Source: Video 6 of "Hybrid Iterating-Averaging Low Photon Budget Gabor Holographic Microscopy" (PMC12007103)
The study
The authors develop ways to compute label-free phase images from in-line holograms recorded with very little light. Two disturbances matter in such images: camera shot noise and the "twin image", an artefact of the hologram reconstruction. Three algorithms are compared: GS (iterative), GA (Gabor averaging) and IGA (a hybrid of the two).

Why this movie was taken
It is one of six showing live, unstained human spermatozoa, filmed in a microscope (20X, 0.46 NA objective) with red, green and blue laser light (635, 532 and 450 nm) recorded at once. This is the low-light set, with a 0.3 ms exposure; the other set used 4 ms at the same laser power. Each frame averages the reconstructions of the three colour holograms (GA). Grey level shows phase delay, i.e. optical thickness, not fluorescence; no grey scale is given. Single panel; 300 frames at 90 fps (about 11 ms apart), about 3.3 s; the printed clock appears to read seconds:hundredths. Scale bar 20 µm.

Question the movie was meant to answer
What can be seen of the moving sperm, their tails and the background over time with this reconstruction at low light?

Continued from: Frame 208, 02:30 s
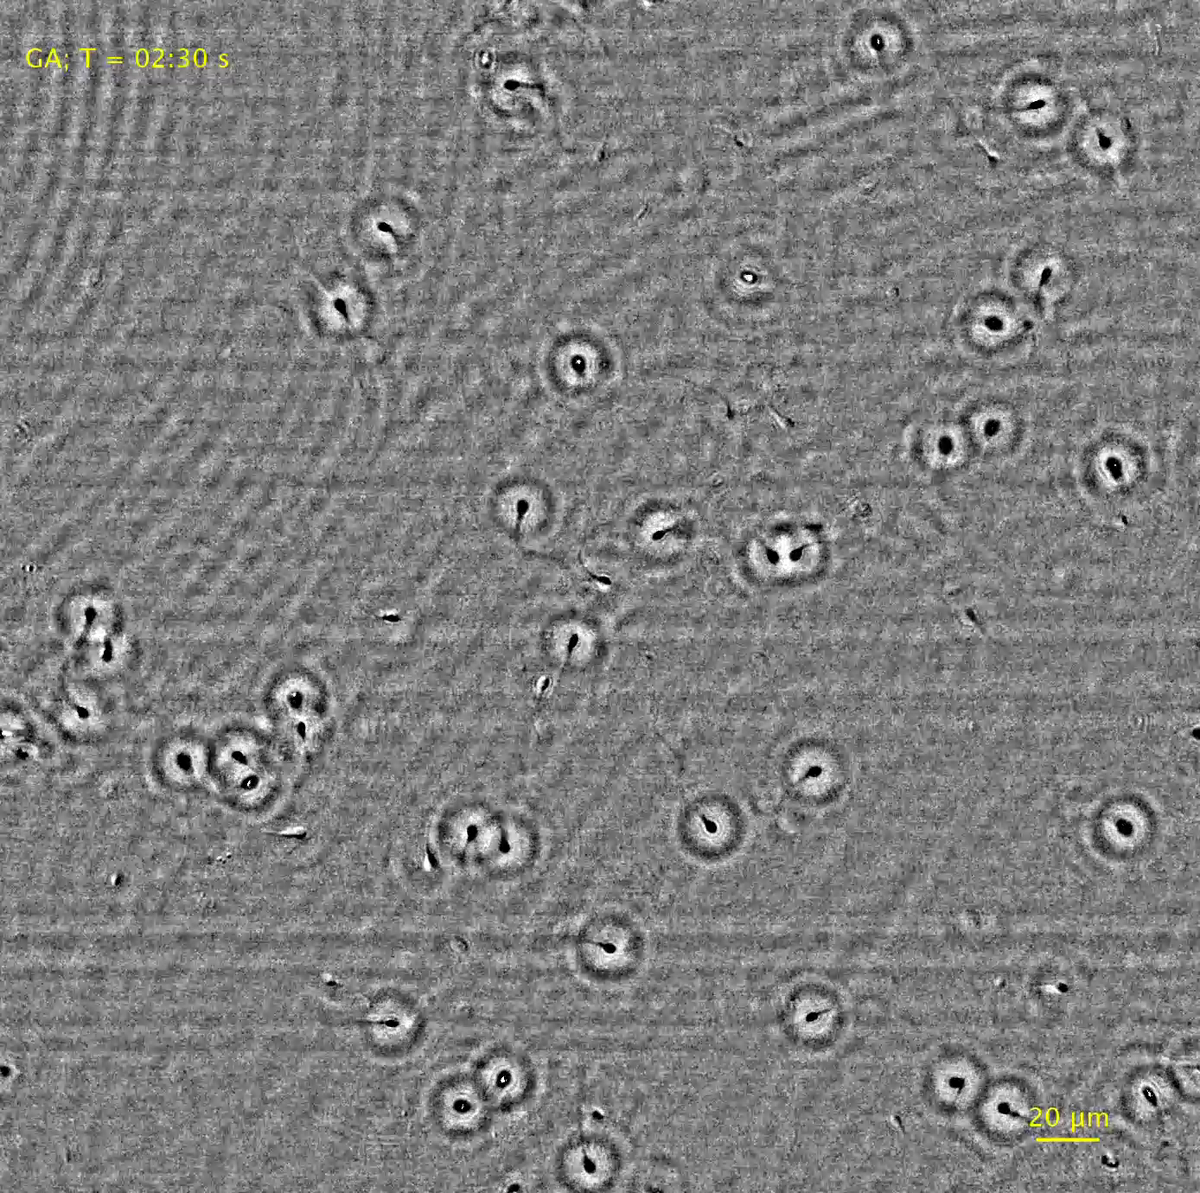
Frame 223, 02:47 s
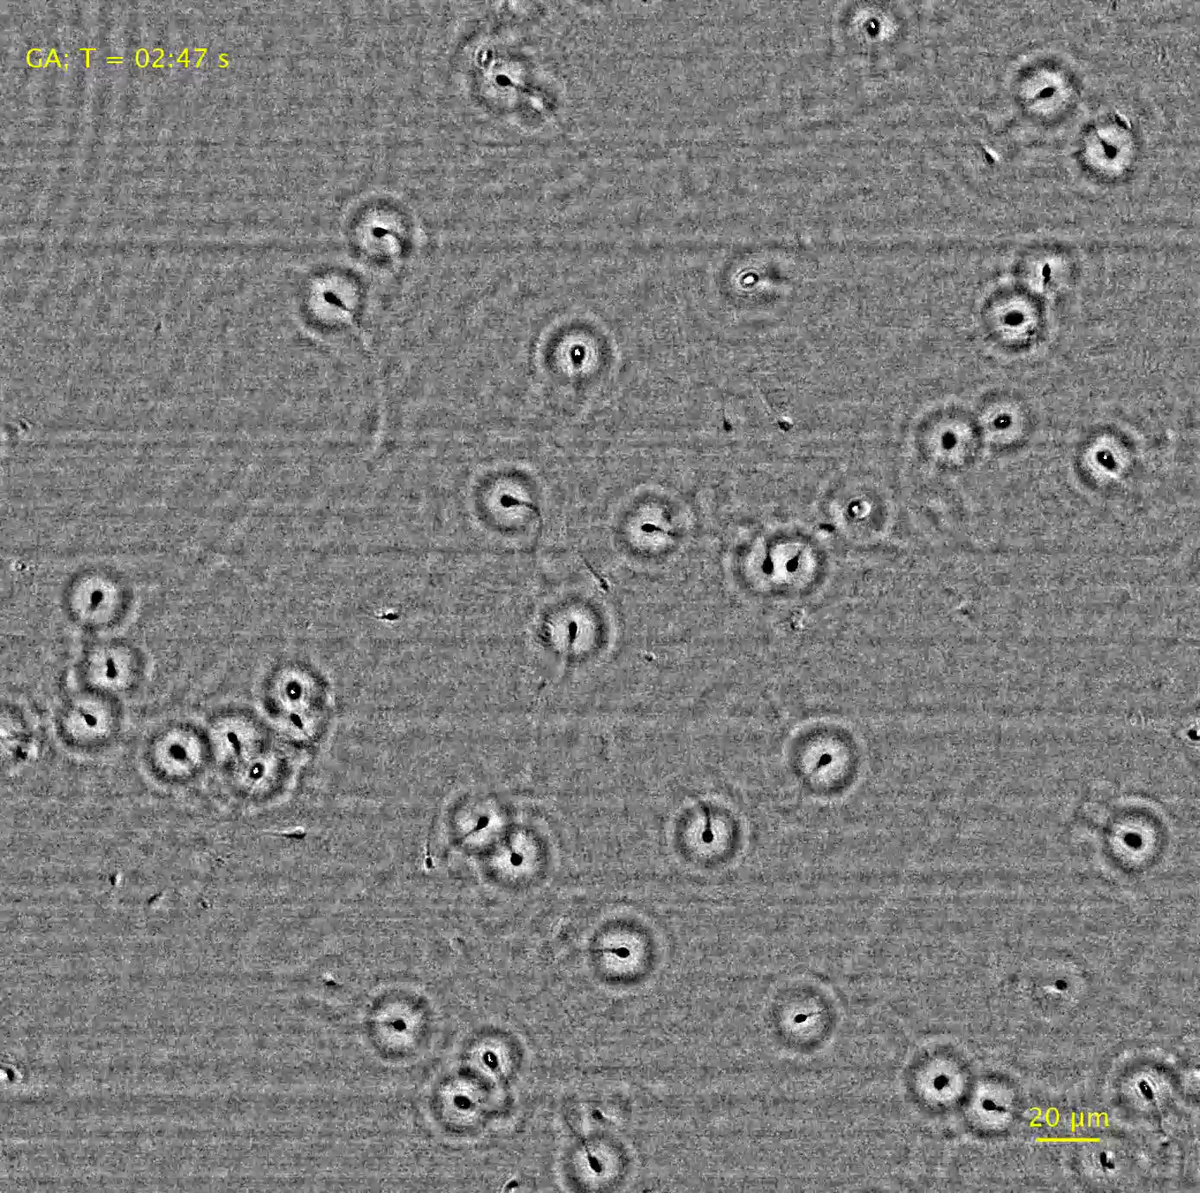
The sperm keep swimming, but the long process behind the lower cell of the upper-left pair should not be taken for its flagellum. A pale trace now runs for about 50 µm behind the head, yet it follows the course this cell has already swum, and in earlier frames a similar pale trace lay ahead of the head, along the course it then took. It is probably left by subtracting a time-averaged background, which marks the whole path. Only the dark base, within about 10 µm of the head, is clearly tail; the head advances about 4 µm.

The tailed swimmer left of centre, whose flagellum is dark, turns by about 70–80°, mostly in the last 0.1 s, as its tail becomes strongly curved. This is probably recoil from a large bend, although a change of course is possible.

At the left edge, two heads part from about 13 to 23 µm. Below centre, the passing pair moves apart from about 12 to 16 µm, confirming a temporary encounter. Right of centre, however, two swimmers stay about 8 µm apart while both advance about 3 µm. Shared headings or weak hydrodynamic coupling could explain this; binding is not shown.

The stationary body behind the swimmer just below centre repeatedly fades and returns, so it may be rocking or changing depth.

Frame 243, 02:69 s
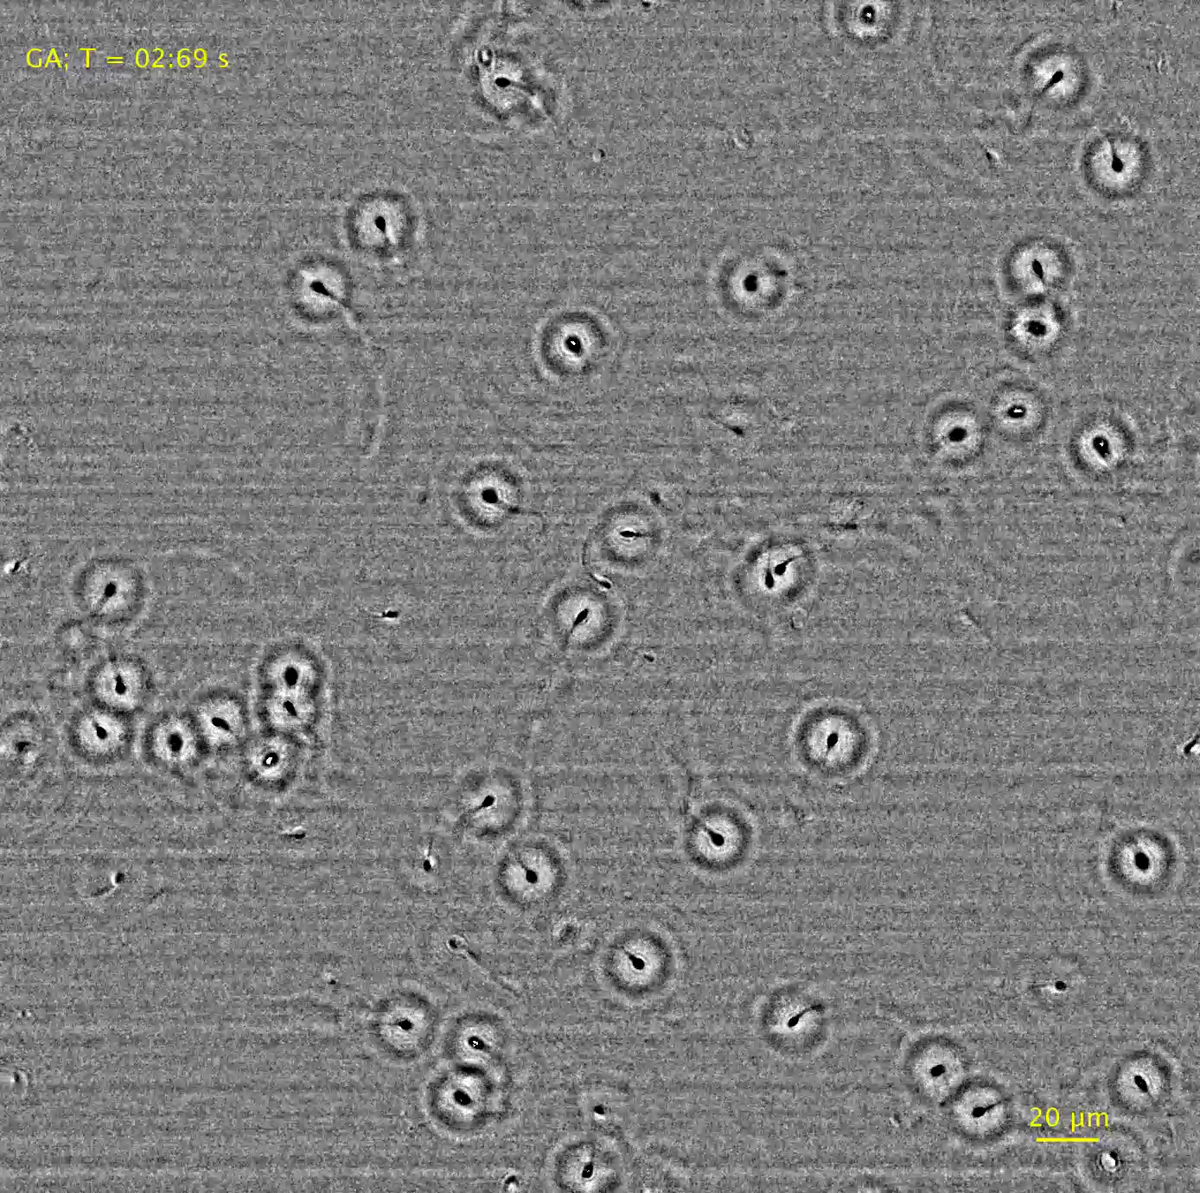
The sperm keep swimming independently, and the pair that passed below centre now separates steadily from about 16 to 28 µm. Each covers about 7 µm in 0.22 s (32–34 µm/s) on diverging courses, so passing left no lasting attachment. The pair right of centre does the reverse: its heads close from 8 to about 5 µm after overlapping near 2:54–2:58. Different depths or brief contact could explain this.

The tailed swimmer left of centre advances about 6–7 µm away from its tail, while the tail changes curvature and swings the head, again showing net thrust with recoil. Just right of it, a small ringless cell holds its head still while its tail goes from nearly straight to a hooked arc, supporting tethering with an active axoneme.

The upper-left swimmer advances about 5–6 µm, yet the far stretch of the pale trace behind it stays in place. That is expected of a mark along its past course, not of a flagellum being drawn forward.

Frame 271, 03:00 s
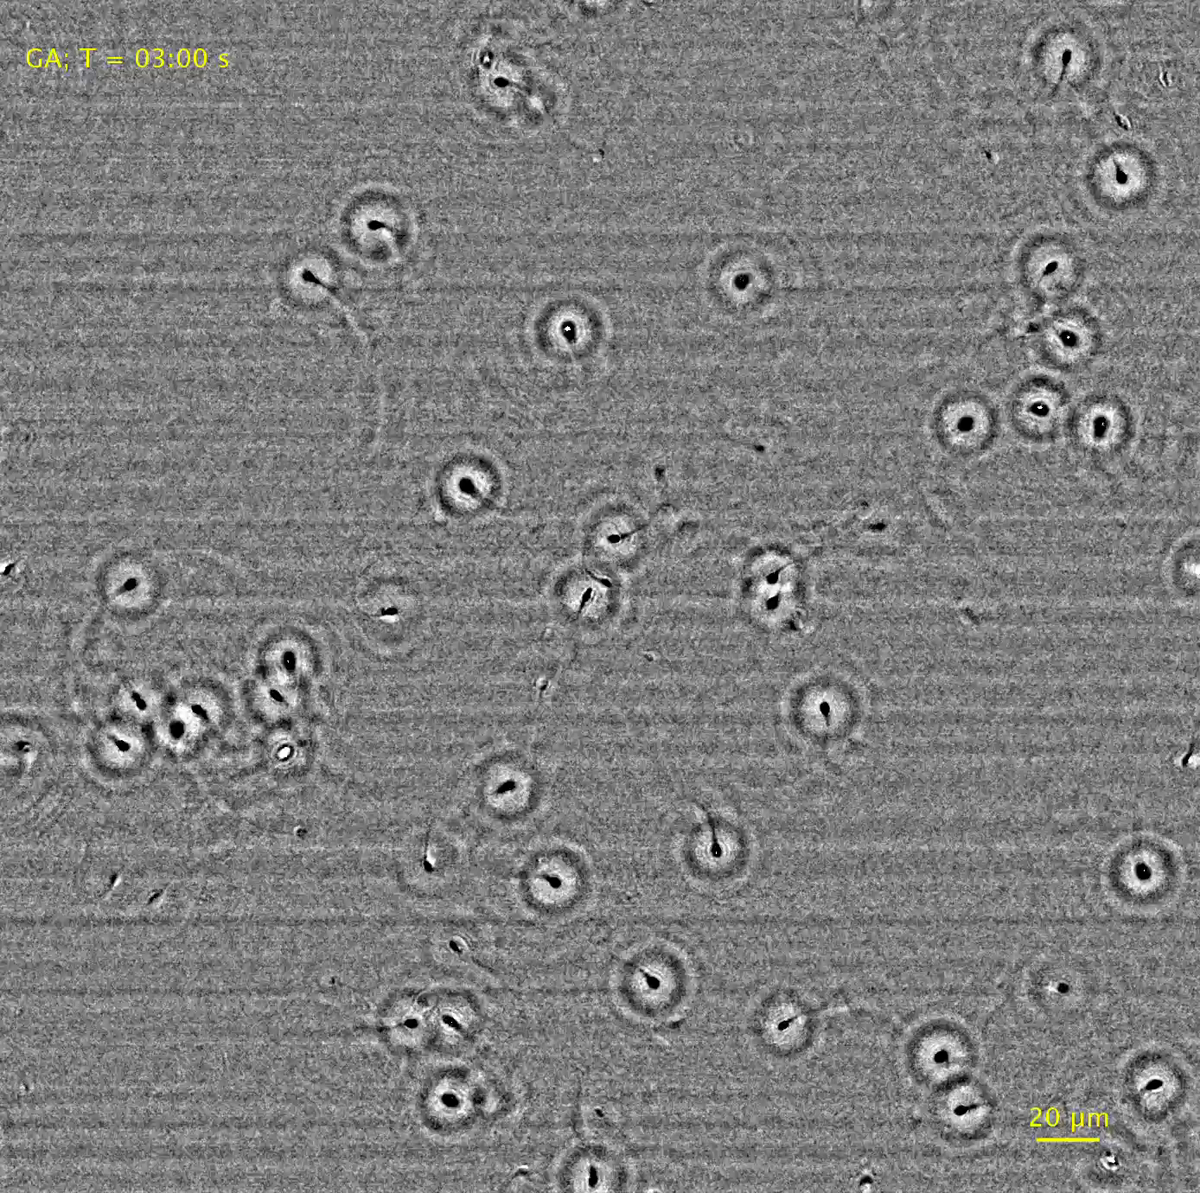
The sperm keep pushing past one another, and speeds stay within this sample's usual range: one swimmer near the middle advances about 8 µm in 0.31 s (26 µm/s). The pair that passed below centre is now about 34 µm apart, up from 28 µm. The close pair right of centre reopens from about 5 to 8 µm, so its overlap shows no lasting binding. New meetings form instead: at lower left two heads close from about 16 to 9 µm, and near the bottom another pair from about 24 to 13 µm, mostly because one cell swims 10 µm.

One lower-left head turns almost wholly bright by about 2:90 and stays so for at least 0.1 s while its broad ring fades. A steep tilt or change in depth probably explains this; swelling is not shown.

The upper-left swimmer advances about 4 µm, while the far end of the pale trace behind it stays put along the course already swum, so the trace does not report where its flagellum lies.

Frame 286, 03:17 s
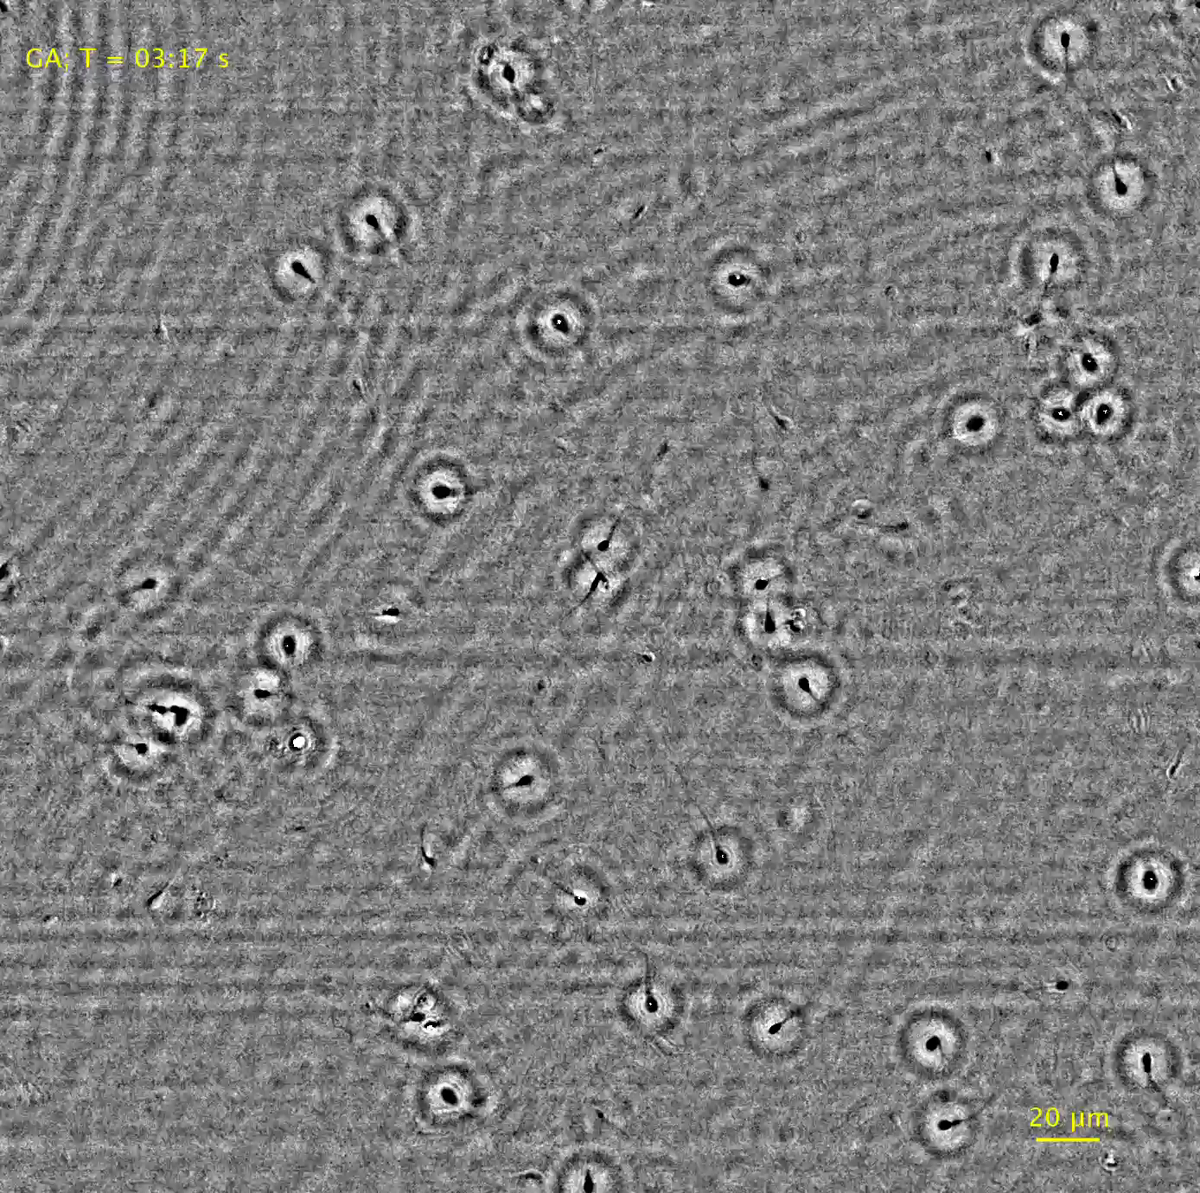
The sperm keep swimming under their own flagellar thrust and regroup as their courses cross, but the recording again seems to skip. From 3:00 to 3:06 heads move a median of about 3.3 µm, which the clock would make 50 µm/s, in several steps of about 1 µm where 0.3 µm is usual. From 3:06 to 3:17 they are back near 20 µm/s. Missing frames adding up to roughly 0.1 s explain this better than a burst of motility.

In the lower-left group, three heads crowd into one compact profile. The pair near the bottom closes from about 14 to 4 µm, while another pair to its right opens from 18 to 26 µm. Overlap in depth or contact could explain the compact groups; binding is not shown.

The bright-headed cell partly darkens near 3:06–3:11, then brightens again while moving about 5 µm, so reversible tilt or depth change fits better than swelling. One anchored cell below centre still curves its tail around a fixed head.

The pale trace behind the upper-left swimmer sinks into background interference fringes at 3:17, which says nothing about its flagellum.

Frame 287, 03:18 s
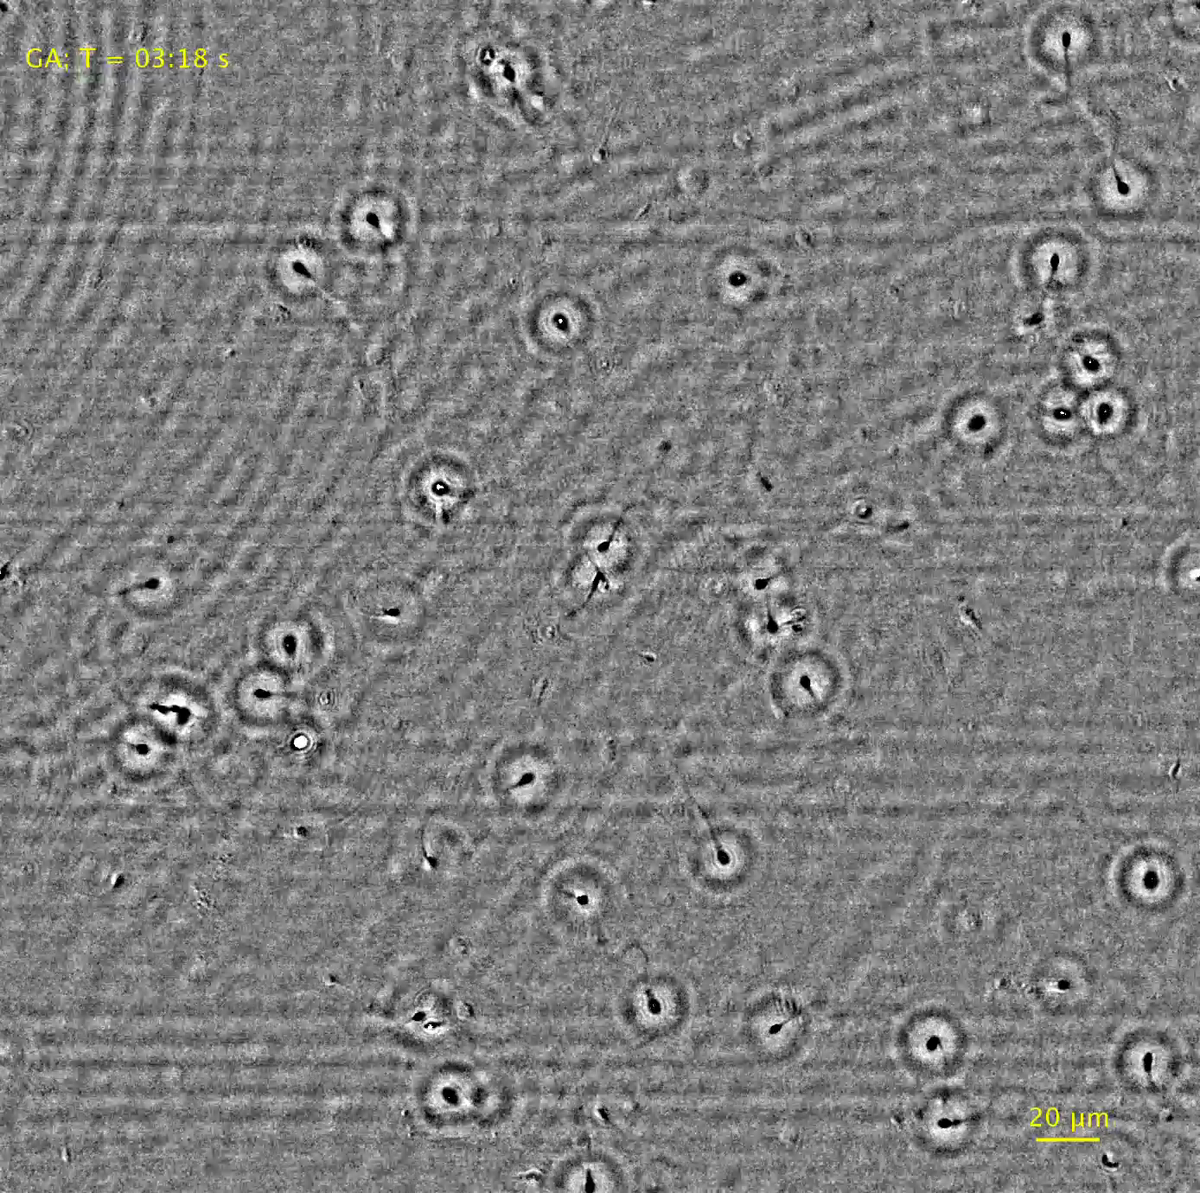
Over one 0.01 s step the sperm hardly travel: most heads stay within about 1 µm. The typical step here, about 0.6 µm, is still roughly twice the usual one, so a frame or two may be missing, though nothing like the jump at 1:32. Either way it covers only a fraction of a flagellar cycle.

The swimmer near the lower middle tilts its head slightly while the visible part of its tail goes from nearly straight to hooked, as expected if a bend is passing along the flagellum. A single step at this noise level cannot establish the beat. The anchored cell below centre again shows a curved tail around its fixed head.

The lower cell of the upper-left pair shows a short dark tail base with pale trace beyond it, on the course already swum, so only the base can be read as flagellum. One head left of centre gains a bright centre in this single step; slight tilt or reconstruction flicker could explain that. The compact groups persist, so whether their cells are bound remains open.

